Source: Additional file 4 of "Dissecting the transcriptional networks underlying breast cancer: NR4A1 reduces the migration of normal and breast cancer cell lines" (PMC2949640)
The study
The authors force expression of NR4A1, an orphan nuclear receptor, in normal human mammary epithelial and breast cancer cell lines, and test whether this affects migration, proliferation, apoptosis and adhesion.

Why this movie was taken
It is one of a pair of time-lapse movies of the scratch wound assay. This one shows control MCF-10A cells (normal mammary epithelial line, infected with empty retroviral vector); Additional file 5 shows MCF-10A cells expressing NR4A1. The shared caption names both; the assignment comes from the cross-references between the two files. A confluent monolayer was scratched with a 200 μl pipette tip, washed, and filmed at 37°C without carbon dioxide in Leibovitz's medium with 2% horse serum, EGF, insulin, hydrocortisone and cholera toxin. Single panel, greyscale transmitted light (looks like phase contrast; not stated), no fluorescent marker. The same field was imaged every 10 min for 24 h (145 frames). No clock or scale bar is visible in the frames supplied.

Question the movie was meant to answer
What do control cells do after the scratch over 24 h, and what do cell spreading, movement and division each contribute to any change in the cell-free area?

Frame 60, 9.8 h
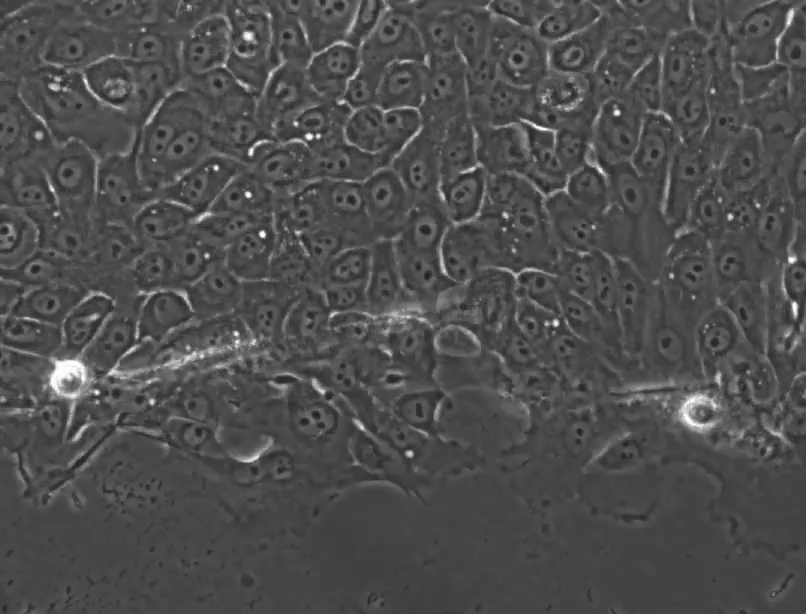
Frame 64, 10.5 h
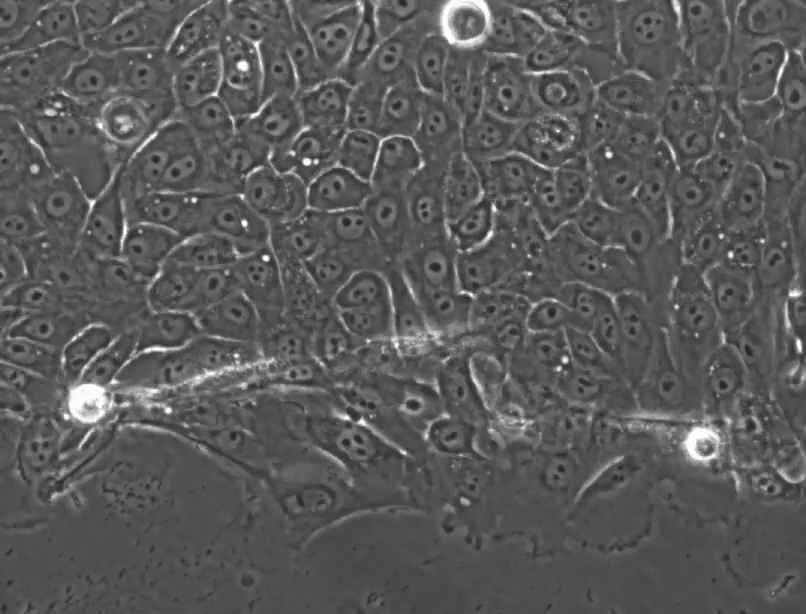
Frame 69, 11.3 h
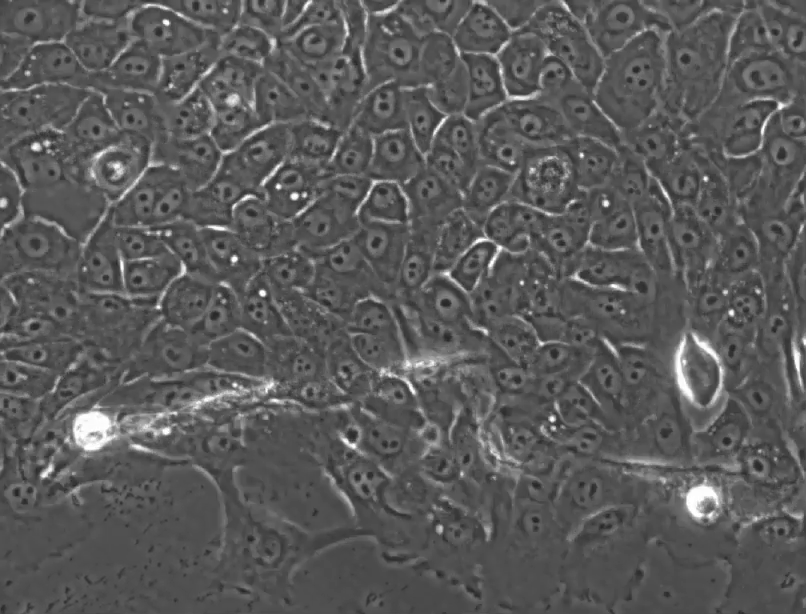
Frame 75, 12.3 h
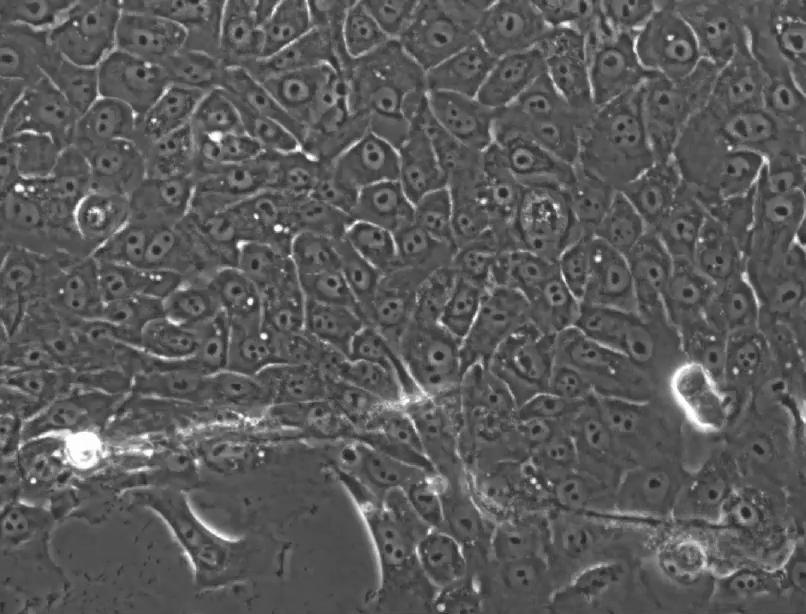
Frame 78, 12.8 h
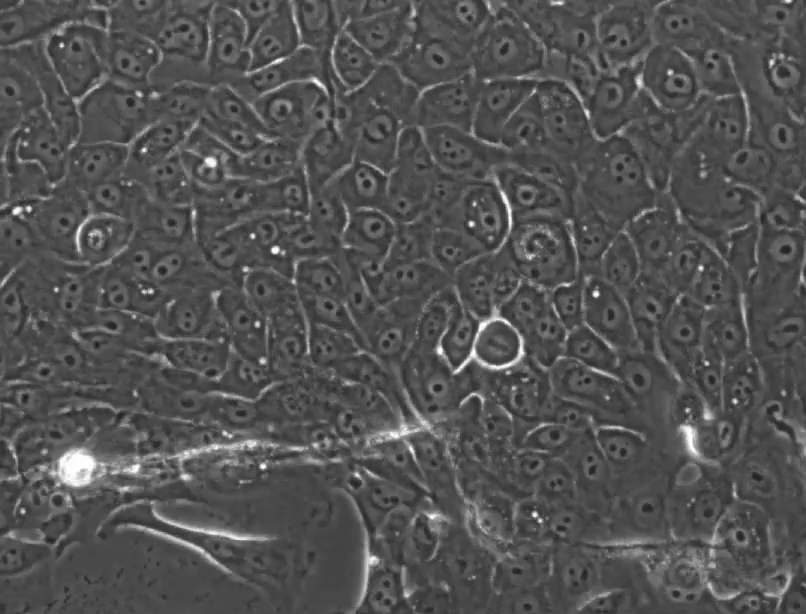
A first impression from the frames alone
Cells behind the slow seam turn from perpendicular to parallel with the wound edge. Seen: at 8.2 h the borders just behind the fold run as a palisade toward the wound. By 12.3-12.8 h, and still at 15-16 h, many borders and cell shapes behind the fold and sphere lie parallel to it, while faster cells farther along are often elongated toward the wound (15.2-15.7 h). The notes report the speed difference but not this change of shape. Inference: cells may be stretched while the front pulls, then compressed or sheared as followers run into a lagging seam. Shape would then be a local readout of strain, visible from about 12 h, before the lag became obvious at 15 h.

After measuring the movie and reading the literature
Borders behind a slow fold briefly turn sideways
Behind the left half of the one slow fold in this wounded cell sheet, cell borders change from pointing at the wound to lying along its edge for about three hours and then back, partly because cells change shape and partly because neighbours swap places; the cause is untested.

A scratch-wounded MCF-10A sheet carries a bright fold with a round cell at its left end. The first reader saw cells behind it turn from pointing at the wound to lying along it, still so at 15-16 h, and proposed strain as the cause.

Two tests needed for that cause fail or cannot be run. Strain preceding shape is not established (p = 0.19 when the lag search is allowed for), and stress cannot be measured here. What follows is one fold in one movie.

The turn itself is seen, but is smaller and shorter than described. Border orientation next to the left half of the fold goes from -0.24 at 7 h to +0.37 at 12 h and back to zero by 15 h. Three of 11 blocks along the front show a full reversal, all on the left. A second estimator agrees. The right half does not take part. Parallel borders at 14-15 h lie several rows farther back.

Are these the same cells? Only partly. Of three palisade cells followed by their nuclei, one becomes a flat cell along the seam and two slide obliquely to the sphere, while a second-row cell takes a flat place at the seam. A patch drawn on the palisade and carried by optical flow turns from -0.33 to +0.40. None of 144 square patches or 189 patches of nearly the same shape changed as much, though that one was chosen after viewing. Patches starting farther back do not turn. Reshaping and neighbour exchange are both at work.

Strain remains the likeliest proximate account, at about even odds. The patch is stretched along the fold and shortened across it; followers outrun the seam at 10-11 h, and the turn reverses when the seam is faster at 13-14 h. But strain predicts orientation weakly across the sheet (r = 0.24-0.36), and deformation rotates borders almost by definition. The seam already lags at 9-10 h, so shape gives no early warning.

A taut margin is the main rival. Cell-free holes lie ahead of the fold through most of the parallel phase. In Additional file 5, which has no fold, the row behind one concave arc is parallel for about four hours.

The source paper reports none of this. The nearest known result is edge-parallel widening with intercalation at Drosophila wound cables; alignment at concave or suspended edges is also known. What is left is a reversible turn behind one moving fold, with its cause untested.

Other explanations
1. Alignment along a taut concave margin or cable. For: cell-free holes lie ahead of the fold through most of the parallel phase and the turn reverses as they fill; 1 concave arc in S5 has a one-row parallel layer. Against: Q starts rising by 9 h; the S5 arc stays concave after its layer disappears; no actin marker, no cut. About 0.25; can act with strain.
2. Replacement and neighbour exchange. For: 2 of 3 followed palisade cells move to the sphere, and second-row cell Q takes a flat place at the seam; patches starting farther back do not turn. Against: P itself flattens, and the advected patch turns. As main cause about 0.15; as a contributor, seen.
3. Ordinary fluctuation. For: of 18 square patches starting below -0.25, 15 moved upward, by up to 0.56. Against: of 8 patches of nearly the same shape starting below -0.2, the largest rise is 0.35. About 0.07.
4. Fold halo, window choice or brightness. For: the region and patch were chosen after viewing. Against: two estimators agree, and the right half behind the same fold does not change. About 0.03.

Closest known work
Nearest, PMC3994776 (passages opened): Drosophila embryo wounds, where cells on two sides extend in their short axis, up to twofold in width, as the contracting cable draws them forward, and rows behind intercalate. Same: widening along the edge at a margin, with neighbour exchange. Left as new: a turn and its reversal behind a moving fold, n = 1.
PMC4309897 (passages opened): tangential actin reorganisation in HaCaT cells around closing non-adherent gaps. Differs: actin, not cell shape; no fold.
PMC12527913 (passages opened): microtubules and focal adhesions parallel to concave edges, perpendicular at convex ones. Differs: inside cells at a free edge.
PMC11459176 (passages opened): simulation where flow shear deforms and aligns cells. Differs: theory, no wound.
PMC5849322 (passages opened): strain-rate-based mechanics of an expanding monolayer; no seam in the passages read.
Work on monolayers flowing around obstacles, recalled from memory, was searched for and not found, so it is an unchecked lead that could lower novelty further.

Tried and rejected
- Whole-fold effect: rejected.
- Persistence at 15-16 h beside the seam: rejected.
- Shape as a warning before the lag: rejected.
- Strain leading shape by 20-40 min (r = 0.67): withdrawn; p = 0.19 against a phase-randomised null over all lags.
- All palisade cells flatten: rejected, 1 of 3. Pure replacement: also rejected.
- Same turn in patches starting farther back: not found in 19 patches.
- Strong sheet-wide strain readout: not found.
- Nuclear elongation and full cell segmentation were not attempted, because phase borders are incomplete. Stress microscopy cannot be done on this movie.

